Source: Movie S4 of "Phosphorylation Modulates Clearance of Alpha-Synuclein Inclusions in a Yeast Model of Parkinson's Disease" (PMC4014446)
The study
The authors express human aSyn fused to GFP in Saccharomyces cerevisiae from a galactose-inducible promoter. They compare wild-type aSyn with S129A, a mutant that cannot be phosphorylated at serine 129, for toxicity, inclusions, location and clearance.

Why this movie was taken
To look at aSyn alongside a marker of traffic from the plasma membrane to the vacuole. Green should be aSyn-GFP; red should be Jen1-mCherry, a membrane transporter that is taken up by endocytosis and degraded in the vacuole, where mCherry can stay visible because it is pH-stable. Live 3D time-lapse (4D) imaging, with images every 10 min after aSyn induction in galactose. Single merged view; no clock or scale bar is visible in the frames supplied. The caption says wild-type aSyn, but Movie S3 has the same caption and the text cites the pair for wild-type and S129A, so this may be S129A.

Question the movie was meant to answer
Where are the aSyn-GFP and Jen1-mCherry signals in the cells over time, and how do they relate to each other?

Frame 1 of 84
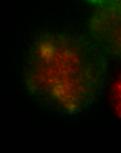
Each budding yeast cell here makes two fluorescent proteins whose paths may cross. Human aSyn-GFP, switched on by galactose, binds lipid membranes; in other yeast work it gathers at the plasma membrane and, at higher dose, forms cytoplasmic inclusions often associated with clustered vesicles. Jen1-mCherry, a lactate/pyruvate transporter, normally sits in the plasma membrane until it is ubiquitinated, endocytosed and carried through endosomes to the vacuole. There mCherry resists acid and proteolysis, while GFP is dimmed by low pH, so vacuolar aSyn-GFP could be under-reported. The experiment asks whether aSyn inclusions meet this endocytic route; whether this strain carries wild-type or S129A aSyn is uncertain.

The central cell already holds most of its Jen1-mCherry inside, in a broad, uneven central region that is probably the vacuole, suggesting that much of the transporter has been internalised. Its aSyn-GFP is still weak, a faint haze toward the cell edge, fitting early induction. About three foci at the margin of the Jen1 region carry both signals, perhaps endosomes or aSyn inclusions beside the vacuole, though overlap in depth could mimic this. Neighbours differ: one has intense Jen1-mCherry, and stronger aSyn-GFP lies at the edge of another, so expression varies between cells.

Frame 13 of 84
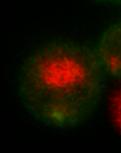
Over about an hour, taking each new image as one 10 min time point, the central cell concentrates Jen1-mCherry in its probable vacuole. The dim, broad Jen1 region brightens and becomes a compact, sharply defined body. This fits continued delivery of transporter into a compartment where mCherry survives, though vacuole shrinkage or rotation, or mCherry maturation, could also intensify the signal. In other work Jen1 reaches the plasma membrane in galactose, and glucose can divert new Jen1 from the Golgi straight to the vacuole (PMC4244573). No clear Jen1 rim is seen here, so some may skip the surface.

Meanwhile, foci carrying both proteins come and go beside the Jen1 region. One stays in place and brightens for at least 30 min, while a second is bright only briefly. About 40 min in, the whole field jumps and the cells look different, probably a change of depth or position, and one large focus then lies on another side. Its apparent replacement of the first is therefore uncertain. Now the clearest focus, near the cell edge and away from the vacuole, is mostly aSyn-GFP with little Jen1. Jen1 may have moved on to the vacuole while aSyn stayed outside, but this focus may also be a new one.

Peripheral aSyn remains faint. The upper neighbour's Jen1 foci first show at the same jump, so they probably came into view rather than formed then.

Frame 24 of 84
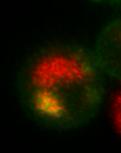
The central cell now gathers aSyn-GFP and Jen1-mCherry into a large shared body beside the probable vacuole. The body appears within about 20 min, touching the Jen1 region, then separates slightly, persists for about half an hour and enlarges. This fits endosomes or vesicles carrying Jen1 clustering with membrane-bound aSyn faster than they are cleared, perhaps with aSyn tethering them. A vacuole lobe pressed against an aSyn inclusion could look similar, and arrival from another depth could explain the sudden onset. A smaller focus with both proteins forms across the vacuole and is dimmer, but still detectable, by the end.

The earlier idea that Jen1 leaves these foci while aSyn stays behind is weakened, since the shared body keeps both.

The main Jen1 region stays bright but bends around a space low in both signals, perhaps the nucleus or another vacuole lobe. Peripheral aSyn stays faint, so the accumulation is local. The upper neighbour's Jen1 patch disappears from view while its aSyn rim persists.

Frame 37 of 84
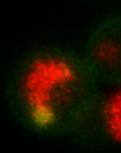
The central cell's shared body loses aSyn-GFP and Jen1-mCherry together, in nearly constant proportion. The body is brightest in both proteins about 10 min in, then over the next 50 min shrinks and dims, each signal falling by about a third. Meanwhile the probable vacuole grows and brightens in Jen1 and extends as a curved lobe until it touches the body. Whole endosomes or vesicles may be docking and delivering their contents, with aSyn degraded or quenched along with them; in other yeast work, aSyn aggregates are cleared mainly through the vacuole (PMC4496687). Contact alone does not prove fusion, however, and part of the body may have dispersed or moved out of depth. General bleaching of mCherry is unlikely, because vacuolar Jen1 brightens.

The parallel decline gives no support to the idea that Jen1 moves on while aSyn stays behind.

The fainter focus across the vacuole keeps both proteins at a low level through most of the interval, so it also lasts longer than a passing carrier. The upper neighbour's internal Jen1 patch is visible again, partly because more of that cell is in view, so its earlier disappearance was probably not clearance.

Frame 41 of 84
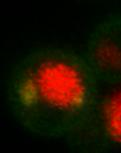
The central cell's probable vacuole rounds up over about 20 min, while its aSyn/Jen1 bodies stay outside its main Jen1-filled region. The curved lobe first shortens into a bean shape, then becomes a compact, bright sphere, leaving a space low in both signals to one side. Lobes may have retracted or merged, or the vacuole may have swollen. However, the foci on opposite sides both turn by roughly 60° in the same sense around the cell centre, so the whole assembly probably rotated, and a new viewing angle could explain much of the shape change.

The older shared body dims further and ends up slightly apart from the vacuole, so the earlier contact did not visibly lead to complete absorption. It still holds Jen1 as well as aSyn, with only a slight shift toward aSyn; the remainder may be endosomes held in an aSyn-bound cluster. The focus at the opposite tip, faint until now, becomes clearer, then smaller and richer in Jen1 against the vacuole edge. This could be docking, though overlap with vacuolar Jen1 could mimic the enrichment. Peripheral aSyn remains faint.

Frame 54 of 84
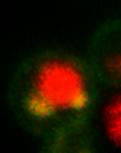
The central cell keeps two aSyn-GFP/Jen1-mCherry bodies at the vacuole margin for about an hour, so these now look like lasting compartments rather than passing carriers. The older body regains both signals within about 10-20 min and then fluctuates. Its earlier dimming was therefore not lasting clearance, and may partly have been a change in depth. It shifts along the vacuole and ends touching it, with a patchy, more Jen1-rich interior. The opposite focus also persists and ends brighter.

Probably, endosomes or vesicles held in aSyn-bound clusters receive Jen1 about as fast as they pass it on. A stable aSyn inclusion with trapped membrane would look similar, and vacuolar Jen1 could spill into the body where they touch. The vacuole's Jen1 stays intense and becomes more uniform, though near-saturated signal would hide further delivery. Its side between the bodies flattens against the low-signal space, perhaps the nucleus.

A cell with diffuse aSyn shifts into place below this one, at nearly full width when first clear, so it was probably already grown. Brief aSyn foci with little Jen1 show near the border between them. They could mark a bud site, where aSyn gathers in other yeast work (PMC12514572), but no budding or division is resolved.

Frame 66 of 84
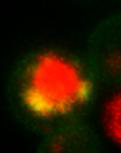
The central cell adds aSyn-GFP and Jen1-mCherry to its older body, which first pulls away from the vacuole, then compacts and brightens for about 40 min. Its peak aSyn nearly doubles; Jen1 also rises but nears the display limit, so the apparent shift toward aSyn is uncertain. The separation shows that contact at the last note had not led to fusion. In the final 10 min the body flattens against the vacuole and becomes richer in Jen1. This could be renewed docking, vacuole expansion or overlap in depth.

The opposite focus moves outward and becomes relatively richer in aSyn, reversing its earlier Jen1 enrichment. A dimmer focus with both proteins appears beside it within about 20 min and ends in a patchy band along the vacuole. It may have split off, or be newly arrived endosomes. Another weak aSyn focus appears at the far margin of the vacuole, so accumulation is spreading to new sites.

Probably, aSyn-bound vesicle clusters are growing and rearranging around the vacuole, with uptake outpacing clearance in the older one. The vacuole's Jen1 stays intense as its outline becomes irregular and slightly larger. The cell below gains a small Jen1 focus.

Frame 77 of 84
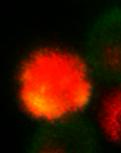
The central cell appears to lose the separation between its Jen1-filled vacuole and the surrounding cytoplasm. For about 20 min the vacuole stays distinct while the older aSyn/Jen1 body broadens against it. Then, within a single 10 min step, the area of intense Jen1-mCherry grows by over 40%, engulfing both bodies, and over the next 30 min it fills most of the cell. The peripheral aSyn haze fades and the cell seems to shrink slightly.

Such abrupt spreading is too fast for new Jen1 uptake alone. Probably the vacuole membrane has failed, releasing stable mCherry and perhaps proteases and acid as the cell dies; acid or proteolysis could then dim aSyn-GFP. However, the original vacuole does not visibly dim as the signal spreads, and because it is at the display limit, dilution cannot be tested. Sudden vacuole swelling, or the autofluorescence of a dying cell, could look similar. Neighbours keep their patterns, so the change is specific to this cell.

Both bodies' aSyn dims, recovers, then dims again, but remains concentrated, so the inclusions have not dispersed. The older body's richer Jen1 is no longer good evidence of endosomal delivery, because Jen1 signal now surrounds it.

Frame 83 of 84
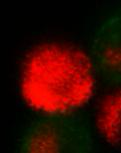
The central cell loses nearly all its visible aSyn-GFP while keeping most of its Jen1-mCherry, as expected if acid and proteases from a failed vacuole now fill a dying cell. Both aSyn bodies fade sharply within about 10 min and are barely detectable by 20-30 min. Neighbours keep their faint aSyn haze and rims, so bleaching across the field is unlikely. The last note found the inclusions still concentrated; their signal has now gone, but quenched GFP cannot be told from degraded aSyn, so the aggregates themselves may remain.

Jen1 then declines more slowly and unevenly. A dim central zone widens and one side of the cell weakens, while the strongest signal stays where the older body lay. The mCherry is probably being degraded or leaking out, with some held in membrane remnants or the old cluster. This late separation of the two signals therefore reports cell breakdown better than normal endocytic sorting. The cell below shows a clearer internal Jen1 patch, partly because more of it is in view.

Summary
Human aSyn-GFP binds membranes, while Jen1-mCherry travels through endosomes to the vacuole, where mCherry survives. The 84 frames hold only 40 different images, each repeated two or three times. Times here take 10 min per new image, about 6.5 h in all; they would be longer if time points were left out, and the delay since induction is unknown. At the start, the central cell holds dim internal Jen1, faint peripheral aSyn and small foci with both proteins. By about 1 h, Jen1 is concentrated in the probable vacuole. By 1 h 50 min, a large body containing both proteins lies beside it, with a fainter focus opposite. The body loses both signals together until 3 h 10 min, then regains both by 4 h 10 min. It brightens further towards 5 h 10 min, its aSyn nearly doubling. The bodies are probably aSyn-bound clusters of endosomes or vesicles that exchange Jen1 with the endocytic route. Around 5 h 40 min, Jen1 spreads abruptly, then fills most of the cell by 6 h; around 6 h 10 min, aSyn-GFP fades sharply. Vacuole rupture and cell death would explain this sequence. Neighbours keep their patterns.

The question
The movie answers this partly. In the central cell, most Jen1 lies in a probable vacuole and most bright aSyn in foci at its margin. These foci also carry Jen1, whereas the vacuole shows little aSyn (frames 24, 41, 66). The overlap is not simple bleed-through: some aSyn foci show little Jen1 (frames 15, 51), and one Jen1-rich neighbour shows almost no aSyn. Neither signal forms a lasting bright rim there; peripheral aSyn is faint. The two proteins therefore meet outside the main Jen1 compartment, consistent with late endocytic membranes; Golgi-derived carriers remain possible, since Jen1 also passes through the trans-Golgi network after endocytosis (PMC4244573). Transfer of Jen1 from the foci to the vacuole is not shown: between frames 26 and 37 the older body loses Jen1 and aSyn in equal proportion as the vacuole brightens. Without a vacuole membrane marker or separate depth views, overlap remains possible, and quenching may hide vacuolar aSyn. Frame 83 reflects cell breakdown. One main cell of uncertain genotype cannot represent the strain.

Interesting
First, the central cell's Jen1 spreads before its aSyn-GFP disappears (frames 71-83). Vacuole rupture may release acid and proteases that dim GFP. Confidence is moderate for cell death and low for rupture as its cause, as the Jen1 signal is clipped and autofluorescence or phototoxicity is possible. Image a vacuole membrane marker with a viability dye and pH sensor, with unilluminated and no-aSyn controls.

Second, the shared bodies last for hours and recover after dimming. In companion Movie S3, one cell's shared foci fade within about 2 h as Jen1 fills a round vacuole, and that cell goes on to bud. Here the foci persist and grow, and the cell appears to die. In other yeast work S129A slows aSyn clearance and promotes inclusions (PMC4496687), and S129A cells in Movie S2 build larger inclusions than wild-type cells in Movie S1, so this may be the S129A strain. Confidence is moderate for persistence, low for genotype and for Jen1 exchange. Test with many cells of known genotype, photobleaching, endosome markers and blocked endocytosis.

Third, the right-hand neighbour has intense Jen1 and little aSyn from frame 1, resembling the central cell at the end. It may have died already, or simply express much Jen1 and little aSyn. Confidence is low; only part is visible. Test with a viability dye, wider fields and an unlabelled strain to check autofluorescence.

